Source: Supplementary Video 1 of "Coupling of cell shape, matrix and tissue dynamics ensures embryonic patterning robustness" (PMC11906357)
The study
The authors study how two cell types of the mouse blastocyst's inner cell mass (ICM), epiblast (EPI) and primitive endoderm (PrE), come to be arranged in the tissue. They use live imaging, cell tracking, perturbations and simulations.

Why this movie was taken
In whole blastocysts the fluid cavity expands and collapses, which makes cells hard to track. Here the ICM was isolated from an E3.5 blastocyst by immunosurgery, which removes the outer cells, and cultured alone without inhibitor. Green is Pdgfra H2B-GFP, a nuclear reporter of PrE fate; cells with low signal are assigned as EPI. Magenta is R26-H2B-mCherry, a nuclear label in all cells. Single panel, spinning-disc fluorescence imaging, one image every 20 min. The printed clock is h:min and runs from 00:00 (stage E3.5 + 3 h, after immunosurgery) to 14:40; the caption gives the period as E3.5 to E4.0. Scale bar 20 µm.

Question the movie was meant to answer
Where are the green-labelled and other cells within the isolated ICM, and do their positions, shapes or reporter brightness change over time?

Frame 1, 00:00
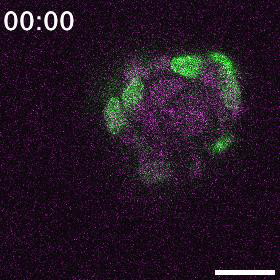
The inner cell mass at this stage is a small ball of cells resolving into two lineages: epiblast, which will build the embryo proper, and primitive endoderm (PrE), the future yolk-sac epithelium. From other work, FGF signalling through ERK pushes some cells toward GATA6 and Pdgfra expression while others keep NANOG. The two fates first arise intermingled, then separate until PrE lines the fluid cavity. Differences in adhesion, surface tension, surface fluctuations, directed movement and polarity have all been proposed to drive this. Here immunosurgery has removed the trophectoderm and with it the cavity, so the isolated tissue shows what its cells can do on their own, with free surface all around.

The sorting is incomplete but already biased. In this plane the cells with the strongest Pdgfra reporter lie at or near the margin of a cluster about 45 µm across; one of them sits only 3–4 µm deeper than the rest, tucked partly behind a neighbour at the edge. The core holds nuclei marked mainly by H2B-mCherry, presumably epiblast. Some margin cells carry only weak reporter, so the outer layer is not yet uniformly PrE. Some outer PrE nuclei are elongated along the surface, perhaps because those cells are spreading over it. Because H2B-GFP is stable, its brightness reflects accumulated Pdgfra expression and lags behind fate changes.

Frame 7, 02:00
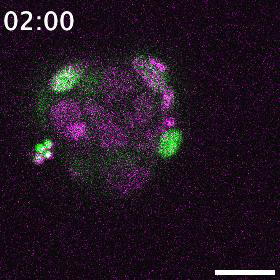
The isolated ICM keeps its biased arrangement without a cavity or trophectoderm: Pdgfra-high nuclei stay at or near the margin while the core remains mostly reporter-low, presumably epiblast. The outer layer is still mixed, with weak-reporter nuclei along one flank and a reporter-low nucleus near the surface at the opposite end. At 01:00 two reporter-positive nuclei were stacked at the margin; by 01:20 only one was evident there. The inner cell may have gained the surface, or its neighbour may have left the plane. The cluster shifts and probably turns, so the drop in bright nuclei in this plane need not mean lost Pdgfra expression, and the partly covered PrE cell seen at 00:00 cannot be followed reliably.

Some cells are probably dying. A cluster of compact, intensely bright fragments carrying both markers appears just outside the tissue by 01:40, as expected of an apoptotic nucleus from a Pdgfra-expressing cell. Small mCherry-rich bodies also collect between margin nuclei: none was evident at 00:00, and about six are visible by 02:00. Cell death during culture explains that better than debris left by the surgery, although a change of depth could bring some into view. Whether the deaths remove misplaced cells or are delayed surgical damage is unresolved.

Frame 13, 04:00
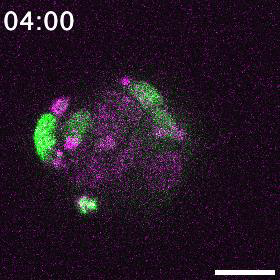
The Pdgfra-expressing cells are increasingly forming a cover over the core. Along the flank that had weak reporter at 02:00, nuclei stretch into thin arcs hugging the surface by 03:00, and at 04:00 two reporter-positive nuclei lie end to end there. Their cells are probably spreading over epiblast, as expected if surface contact is favourable to PrE, though crowding or an oblique section could also elongate nuclei. Rising Pdgfra expression on this flank is possible, but cells entering the plane would look the same.

Cover remains incomplete: the lower margin has only reporter-low nuclei in this plane. On the opposite side, a very bright nucleus comes into view from 03:20, and by 03:40 a weaker reporter-positive nucleus sits one layer inside it, so some PrE-biased cells are still internal. Its arrival, and the loss of the bright nucleus on the far flank, fit turning of the cluster.

The presumed apoptotic nucleus compacts by 02:20 and persists outside the tissue, consistent with extrusion, with no sign yet of engulfment.

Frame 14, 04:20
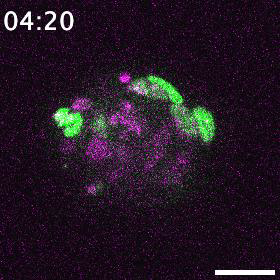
The isolated ICM has probably rolled or shifted in depth, bringing a different section of its PrE cover into view. Two strongly Pdgfra-positive nuclei now lie at the surface on the flank that carried only weaker reporter at 04:00, one a thin arc and the other a plump oval. Stable H2B-GFP is unlikely to accumulate this much in 20 minutes, so this is not good evidence of new Pdgfra expression. Weaker reporter-positive nuclei lie beside and just beneath them, so PrE-biased cells may be layered here rather than in a finished single sheet. The core and lower margin remain mostly reporter-low.

On the opposite side, a lobed Pdgfra-positive body replaces the smooth, elongated nucleus. Its outer lobe is rich in both markers, like the earlier extruded remnant, whereas the other lobe has the weak mCherry of an ordinary PrE nucleus. A dead-cell fragment overlapping a living PrE nucleus fits that best; a cell dying or dividing in place is not excluded. The remnant outside the lower margin is gone, with only a small, dim fragment near its place, which fits movement or loss from the plane and does not show engulfment.

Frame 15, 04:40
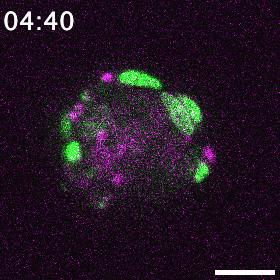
The isolated ICM is turning as a unit, carrying its PrE cells with it. The arc-shaped Pdgfra-positive nucleus, its plump neighbour and the compact body on the opposite flank all shift the same way around the core, by roughly 10–25°, in the sense in which the extruded remnant swung before 04:00. This supports the earlier inference of rolling and means these moves are not evidence of individual cells migrating. What drives the turning is unknown.

PrE organisation is largely unchanged: bright nuclei stay at the surface over a mostly reporter-low core. The arc now looks thicker, perhaps because it is cut differently. Its plump neighbour abuts a weaker reporter-positive nucleus, with the brighter signal outermost, so PrE-biased cells probably remain layered there.

Where the lobed body lay, a compact, Pdgfra-rich body about 6 µm wide now sits in the margin beside a thin, weaker positive nucleus. Its mCherry is no higher than in living PrE nuclei, so its chromatin is not condensed; it is probably the edge of a living PrE nucleus, and the double-marked lobe has left the plane. A small Pdgfra-positive body beside an mCherry-rich one newly appears on the lower flank, probably brought in from another depth; whether it is living or a fragment is unclear.

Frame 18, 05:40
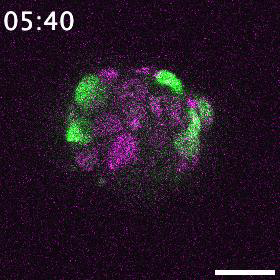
The isolated ICM reverses its turn, and its PrE cells hold the surface as they are carried back. From 04:40 to 05:40 the arc-shaped nucleus returns about 30° around the core, and between 05:00 and 05:20 the two Pdgfra-positive nuclei on the opposite flank move about 15° in the same sense. This still looks mainly like movement of the whole tissue rather than of single cells, but the reversal speaks for rocking rather than steady, driven rotation.

The compact body in the margin broadens by 05:00 and is a smooth oval by 05:20, as expected of a living PrE nucleus first cut near its edge. Its neighbour looks brighter by 05:40, but changing depth could explain that as well as rising Pdgfra expression.

On the other flank, a reporter-positive nucleus is drawn out along the surface at 05:20, as expected of a spreading cell. By 05:40 a weaker positive nucleus bulges outside a thin, brighter one, so PrE cells remain layered there. Reporter-low nuclei still occupy gaps in the margin as well as the core, leaving the cover incomplete.

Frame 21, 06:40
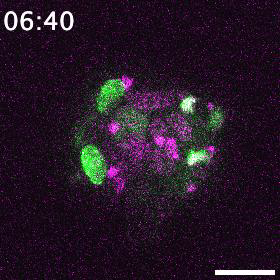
One PrE cell is probably dividing within the surface layer. Its smooth, elongated nucleus at 06:00 turns clumpy and bright in both markers by 06:20, as expected when chromatin condenses, and by 06:40 two compact, double-marked bodies lie in the margin about 18 µm apart, on either side of the place it held. They match in the brightness of both markers, and each is well under half the area of the nucleus at 06:20, so separated sister chromosome sets are the best reading. One of them lies near where another PrE nucleus was thinning at 06:20, so two separately condensing cells, or apoptotic condensation, are less likely but not excluded. Either way, the gain in brightness reflects packed histone rather than new Pdgfra expression.

Other strongly Pdgfra-positive nuclei stay at the surface, while a weakly positive one sits inside the core from 06:20, so sorting remains unfinished. Dead-cell fragments reappear outside the margin at 06:00 and are gone by 06:40. Small mCherry-rich bodies now dot the core and margin, perhaps apoptotic remnants, but neither their origin nor any engulfment can be traced in this plane.

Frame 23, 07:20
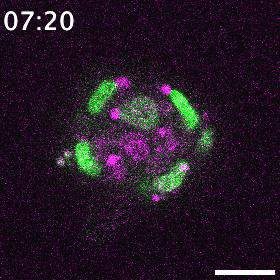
The dividing PrE cell has probably completed mitosis, leaving its daughters in the surface layer. Neither compact body seen at 06:40 remains condensed: by 07:00 smooth, larger nuclei occupy both places, one drawn out along the surface and one oval. Such recovery fits decondensing chromatin after anaphase and argues against apoptosis. Both also keep about the mother nucleus's high share of mCherry, well above that of most other surface PrE nuclei, which strengthens the case for a sister pair, though lineage is unproven with 20-minute sampling.

The lower presumed daughter then leads the change in cover. It shifts about 10 µm along the surface toward the reporter-poor lower margin by 07:20 and lengthens to about 14 µm, while PrE nuclei on the opposite flank hold their places. This is more than turning of the whole tissue and probably reflects separating daughters and a PrE cell spreading over bare core, although rolling in depth could contribute.

At 07:00 a plump, Pdgfra-high nucleus lies outside the elongated daughter; by 07:20 a single bright arc remains there, with the lower mCherry share of the plump nucleus, so the daughter may have slipped out of the plane. Four strongly positive nuclei now ring the section, mostly flattened along the surface. The weakly positive internal nucleus is clearer but stays beneath a gap between surface PrE nuclei, with no convincing outward movement. Its sharper signal may simply reflect depth. Small double-marked fragments reappear outside the margin.

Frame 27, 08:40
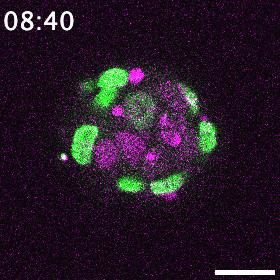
The PrE cells now form a more continuous shell, though part of what appears is sectioning. At 08:40 most of the margin carries strongly Pdgfra-positive nuclei, including the lower side that was reporter-low at 04:00, while the centre holds mainly reporter-low, presumably epiblast, nuclei. The new pair on that side is probably not from division: a Pdgfra-rich extension beside the paler nucleus was visible earlier, and neither nucleus condensed.

In-plane turning looks slower. Nuclei on one flank dim at 07:40 and then recover, too fast for loss and renewal of stable H2B-GFP, so a depth change is likelier than changing Pdgfra expression.

The weakly positive internal nucleus persists without moving outward or clearly brightening. It may be undecided, not yet sorted, or an epiblast-directed cell retaining old reporter. A gap in the PrE cover remains near it, and next to that gap two bright nuclei are partly stacked, so the layer is not yet single. The extruded remnants shrink to one small body outside the tissue, without visible engulfment.

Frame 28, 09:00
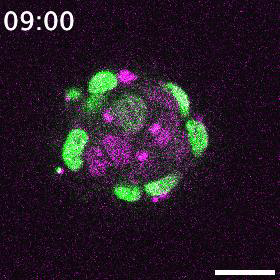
The PrE cells hold their surface ring around a mostly reporter-low core, with no clear individual sorting move. The whole ICM drifts about 3 µm with only slight turning, so surface and core nuclei keep nearly the same neighbours.

On the flank opposite the stacked pair, a thin, pale nucleus becomes a broad, Pdgfra-rich arc along the surface. Twenty minutes is short for that much stable H2B-GFP to accumulate, so the cell was probably at the edge of the plane before. Conversely, the inner nucleus of the stacked pair dims, most likely by shifting in depth; this does not show the layer becoming single.

The weakly positive internal nucleus looks rounder and more evenly labelled but remains inside. Near it, the margin holds a compact mCherry-only body between PrE nuclei, perhaps a dying reporter-low cell or remnant. A small reporter-positive body outside the stacked pair becomes clearer, with an mCherry-rich spot beside it, possibly another apoptotic fragment.

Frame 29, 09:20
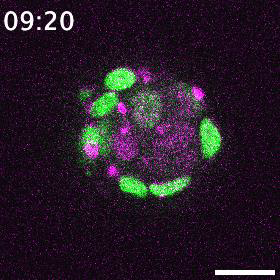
The ICM keeps its PrE-over-epiblast arrangement while drifting a few micrometres and turning slightly, but parts of the shell pass through different depths. The inner nucleus of the stacked pair returns to full brightness in 20 minutes, supporting my view that its dimming at 09:00 was a depth effect, not loss of Pdgfra expression. The pair now sits almost side by side along the margin, so some of the apparent layering was probably sectioning. Conversely, one surface arc on the opposite side fades to a trace, probably leaving the plane.

The clearest local change is on the flank beside the pair: a broad, smooth PrE nucleus gives way to a smaller, uneven one abutting a compact, mCherry-rich mass, with weaker reporter signal just inside. This could be nuclear condensation in a dying cell, or a remnant brought into view against a living PrE cell; engulfment is possible but not shown. The weakly positive internal nucleus keeps its place inside the core.

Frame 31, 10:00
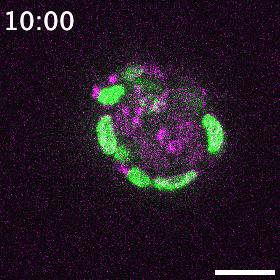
The PrE cells keep their surface ring around the reporter-low core, and on one flank they now look more like a smooth, single layer. There, the uneven nucleus beside the mCherry-rich mass gives way by 09:40 to a smooth, elongated nucleus that curves along the surface by 10:00. My suggestion of a dying PrE cell is therefore weakened: an mCherry-rich remnant lying against a living nucleus fits better, and what became of it is unclear. A smaller, weaker Pdgfra-positive body appears between this nucleus and the next, perhaps a cell joining the layer or the edge of one at another depth.

One nucleus of the former stacked pair is no longer bright by 09:40, with only faint reporter nearby, too fast for stable H2B-GFP to decay. It probably left the plane, so the tissue has likely tilted again.

The weakly positive internal nucleus looks fainter at 09:40, and small, double-marked patches lie near its place at 10:00. It may be condensing for mitosis or apoptosis, or leaving the plane; outward sorting is not shown. The margin nearby still lacks strong PrE nuclei.

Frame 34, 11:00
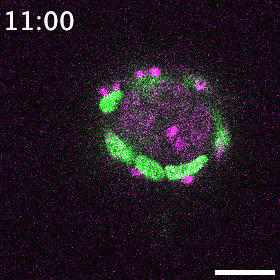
PrE nuclei on one flank close ranks into a continuous single row. The elongated nucleus slides along the surface until it meets its neighbour, mostly between 10:20 and 10:40, so three Pdgfra-high nuclei lie end to end. The weak body between them fades first, more likely leaving the plane than joining the row. Meanwhile the gap behind the sliding nucleus roughly doubles. This is more than rigid turning, and may be local PrE movement, though tilt or the section's slight flattening could contribute.

Cover stays incomplete on the opposite margin. The bright nucleus on the far flank thins and pales, probably a depth change. Near the former weakly positive internal nucleus, a short bar appears under the margin at 10:20, then a rounded nucleus of similar marker balance at 10:40, and only haze by 11:00. After the patchy signal of 10:00, this could be the same cell coming through mitosis or moving outward, or another cell at a different depth; it cannot be traced.

Compact mCherry-rich bodies line the outer side of several PrE nuclei, perhaps extruded remnants or cargo within PrE cells. One in the core stays condensed for the hour, which fits a dead-cell remnant better than mitosis.

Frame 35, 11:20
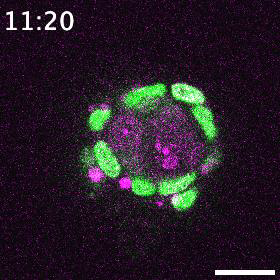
The isolated ICM now shows PrE cells around most of its surface, mainly because a different depth is in view. The whole cluster shifts about 6 µm, and three Pdgfra-high nuclei become sharp along the margin that looked poorly covered at 11:00. Each matches faint reporter haze already there, and 20 minutes is too short for so much stable H2B-GFP to accumulate. I therefore overstated that gap in the cover: at least part of it came from sectioning.

Most PrE nuclei lie lengthwise along the surface, as expected of a flattening epithelial-like layer, while the core remains reporter-low, presumably epiblast. The layer is not uniformly single, however: a compact Pdgfra-positive nucleus now sits outside the lower arc, its mCherry-rich end near where a remnant lay. It could be a surplus or extruded PrE cell, or a living cell touching debris.

The three-nucleus row has reopened, with a compact mCherry-rich body in the gap, so the earlier closure was either transient or partly a section effect.

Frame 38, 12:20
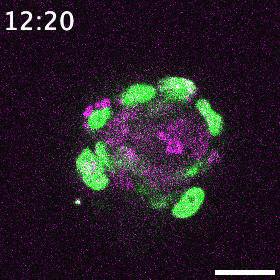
The PrE cells still envelop a mostly reporter-low core, while outer nuclei come into view on two flanks as deeper ones fade. Outside the lower arc, the compact Pdgfra-positive nucleus broadens by 11:40 and becomes a smooth oval about 13 µm long by 12:20, with small dark spots that are probably nucleoli. This corrects my suggestion of an extruded cell: it is more likely a living PrE cell first cut near its edge. The arc beneath it thins to a trace. Similarly, reporter haze outside another surface nucleus becomes a large, lobed signal by 12:00, probably overlapping nuclei, as the inner one narrows.

Such paired changes fit a tilting, curved shell cut at a wider level, so some apparent PrE layering may be oblique sectioning, although real stacking remains possible.

A weakly Pdgfra-positive nucleus reappears inside that flank, possibly the earlier internal one. mCherry-rich fragments still cling outside another PrE nucleus, and the condensed core body persists, without visible clearance.

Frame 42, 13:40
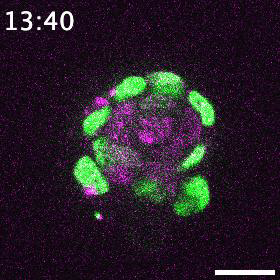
The PrE cells hold a near-complete cover around the reporter-low core and keep the same surface neighbours while the ICM turns slightly. Yet this cover is not one sheet everywhere. On the lower flank the inner arc returns from a trace to a full, flattened nucleus by 13:00, while the plump nucleus outside it stays large and becomes two-lobed. Tilt alone no longer explains that pair, so I leaned too far toward oblique sectioning: some PrE cells are probably stacked. On the opposite flank the lobed signal resolves by 12:40 into two nuclei, a thin inner one and a plump outer one. The two lobes of unequal brightness at 13:40 may be overlapping nuclei; no mitotic condensation is seen.

Between these flanks a weakly Pdgfra-positive nucleus becomes clearer, through focus or rising expression. The weakly positive internal nucleus remains inside, so sorting is unfinished.

The condensed core body varies between clumps and a bright patch within broader mCherry signal, perhaps a remnant against a living epiblast nucleus. mCherry-rich fragments still cling outside PrE cells, without demonstrated uptake.

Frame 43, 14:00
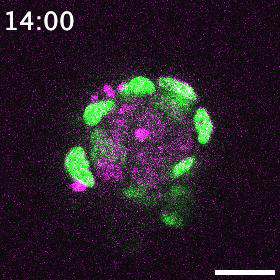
The isolated ICM turns about 10–20° as a unit, against the slight turn of the preceding hour, with PrE nuclei and the fragments beside them carried round together, so the surface cells mostly keep their neighbours over the reporter-low core. The plump, two-lobed Pdgfra-positive signal outside the lower arc largely disappears. One lobe fades to haze, while a small positive body remains about where turning would place the other. The lobes behave separately, so they were probably two overlapping nuclei. Loss this fast fits cells leaving the plane better than decay of stable H2B-GFP, though death of one is not excluded.

The weaker margin nucleus nearby dims again, so focus, not rising expression, better explains its clarity at 13:40. On the opposite flank the thin nucleus inside the plump PrE cell also fades to haze and merges with the weakly positive internal nucleus, leaving an apparent gap in the cover that is probably one of depth.

The core body is again compact and mCherry-rich, about 5 µm across, which supports a dead-cell remnant. Another remnant stays against the end of the same PrE nucleus as it turns, suggesting attachment or uptake, which nuclear labels cannot distinguish.

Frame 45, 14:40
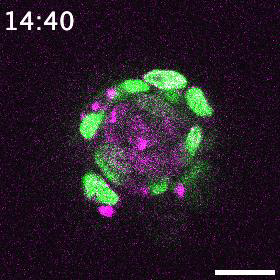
At the end of the recording, the isolated ICM has PrE cells around most of its surface and a reporter-low core, so this arrangement is held without a trophectoderm or cavity. Since 14:00 the tissue has turned back by roughly 20°, reversing the previous turn and carrying most PrE nuclei with it, though two of them close the small gap between them until they meet. Such back-and-forth fits rocking better than sustained rotation.

The haze against the weakly positive internal nucleus sharpens by 14:20 into a thin Pdgfra-positive arc, about where the thin inner nucleus lay at 13:40, with the rounder, paler nucleus inside it. The two are therefore probably separate cells that both persist. The arc could be a PrE cell flattened over epiblast. It lies inside another bright PrE nucleus, so some layering remains.

A remnant still travels with that outer PrE nucleus but now stands slightly clear of it, leaving attachment and uptake unresolved. Other mCherry-rich bodies sit in gaps between PrE nuclei, and the core remnant persists.

Over the movie, PrE cells began biased outward, and the reporter-covered share of the margin rose from about half to more than four fifths, but the frames do not show whether sorting, spreading, division, reporter gain or depth contributed most.

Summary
The ICM resolves epiblast and primitive endoderm (PrE) from initially mixed cells; in other work, FGF/ERK signalling drives the fate choice. This movie joins that process late, after removal of trophectoderm and cavity. At 00:00, Pdgfra-expressing nuclei were already biased outward, but stretches of margin were reporter-low. Around 03:00–04:00 some surface nuclei lengthened along the margin, as expected if PrE cells spread over epiblast. The tissue rocked, turning one way until about 04:40 and back by 06:00, and carried PrE cells with it. One surface PrE cell probably divided at 06:20–07:00, and its lower presumed daughter shifted about 10 µm into the bare lower margin. By 08:40–09:00 a ring of Pdgfra-high nuclei surrounded a mainly reporter-low core. Reporter-positive nuclei covered about half of the margin at 00:00, 40% at 04:00, 70% by 09:00 and over 80% from 11:20 in most frames, in sections of similar width. The last rise came in one step, with a change of depth. Some layering, gaps and weakly positive inner nuclei remained at 14:40. The movie therefore shows a bias becoming a fuller envelope, with its driving force unresolved.

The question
Partly. Position is answered best: Pdgfra-high nuclei favour the surface and reporter-low nuclei the core, incompletely at 00:00 and more clearly at 09:00, 11:20 and 14:40. Shape is answered in part: many surface nuclei lie flattened along the margin, but section angle also alters their outline, and cell borders are unlabelled. Brightness is least certain. Later PrE nuclei are generally brighter than the dimmer ones at 00:00, which fits accumulating H2B-GFP, yet abrupt changes, such as 04:20, 11:20 and 14:00, are better explained by depth. No inner Pdgfra-positive cell could be followed outward. In other work on isolated E3.5 ICMs, 44% of the final PrE layer came from cells already reporter-positive at the surface, only 5% from positive cells moving out, and the rest from initially negative cells that gained reporter (PMC5680175). Spreading, division and reporter gain may thus matter as much as sorting here, but this single plane cannot separate them.

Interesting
1. The ICM rocks rather than rotating steadily: it turned one way before 04:40 and back by 06:00, and again reversed at 14:00–14:40. The reversals are fairly certain; their cause is not. They make passive movement or changing traction more likely than sustained collective rotation. Embedding in soft gel, volumetric tracking and actomyosin inhibition could separate them.

2. Compact mCherry-rich bodies, not evident at 00:00, accumulate against PrE nuclei, in gaps between them and in the core (02:00, 11:20, 14:40). They are probably dead-cell remnants, moderately sure; they also build up in the aPKC-inhibited ICM of Supplementary Video 7. In isolated E3.5 ICMs 30% of Pdgfra-positive cells died (PMC5680175), and in mouse blastocysts over 20% of apoptotic cells were engulfed by neighbours (PMC8085119). They may be dead epiblast cells, or PrE remnants inside neighbours: mCherry resists acid quenching (PMC3931630), whereas GFP is acid-sensitive, so engulfed PrE chromatin could lose its reporter signal. Engulfment here is a guess. Membrane and lysosome labels, caspase reporters and neutralising lysosomes would test it.

3. A weakly Pdgfra-positive round nucleus lay inside at 09:00, and a similar one at 14:40, though their identity is unproven. Such cells could be undecided, late-sorting PrE, or epiblast retaining stable reporter (low confidence). Three-dimensional tracking followed by NANOG, GATA6 and SOX17 staining, or a short-lived reporter, would distinguish these.

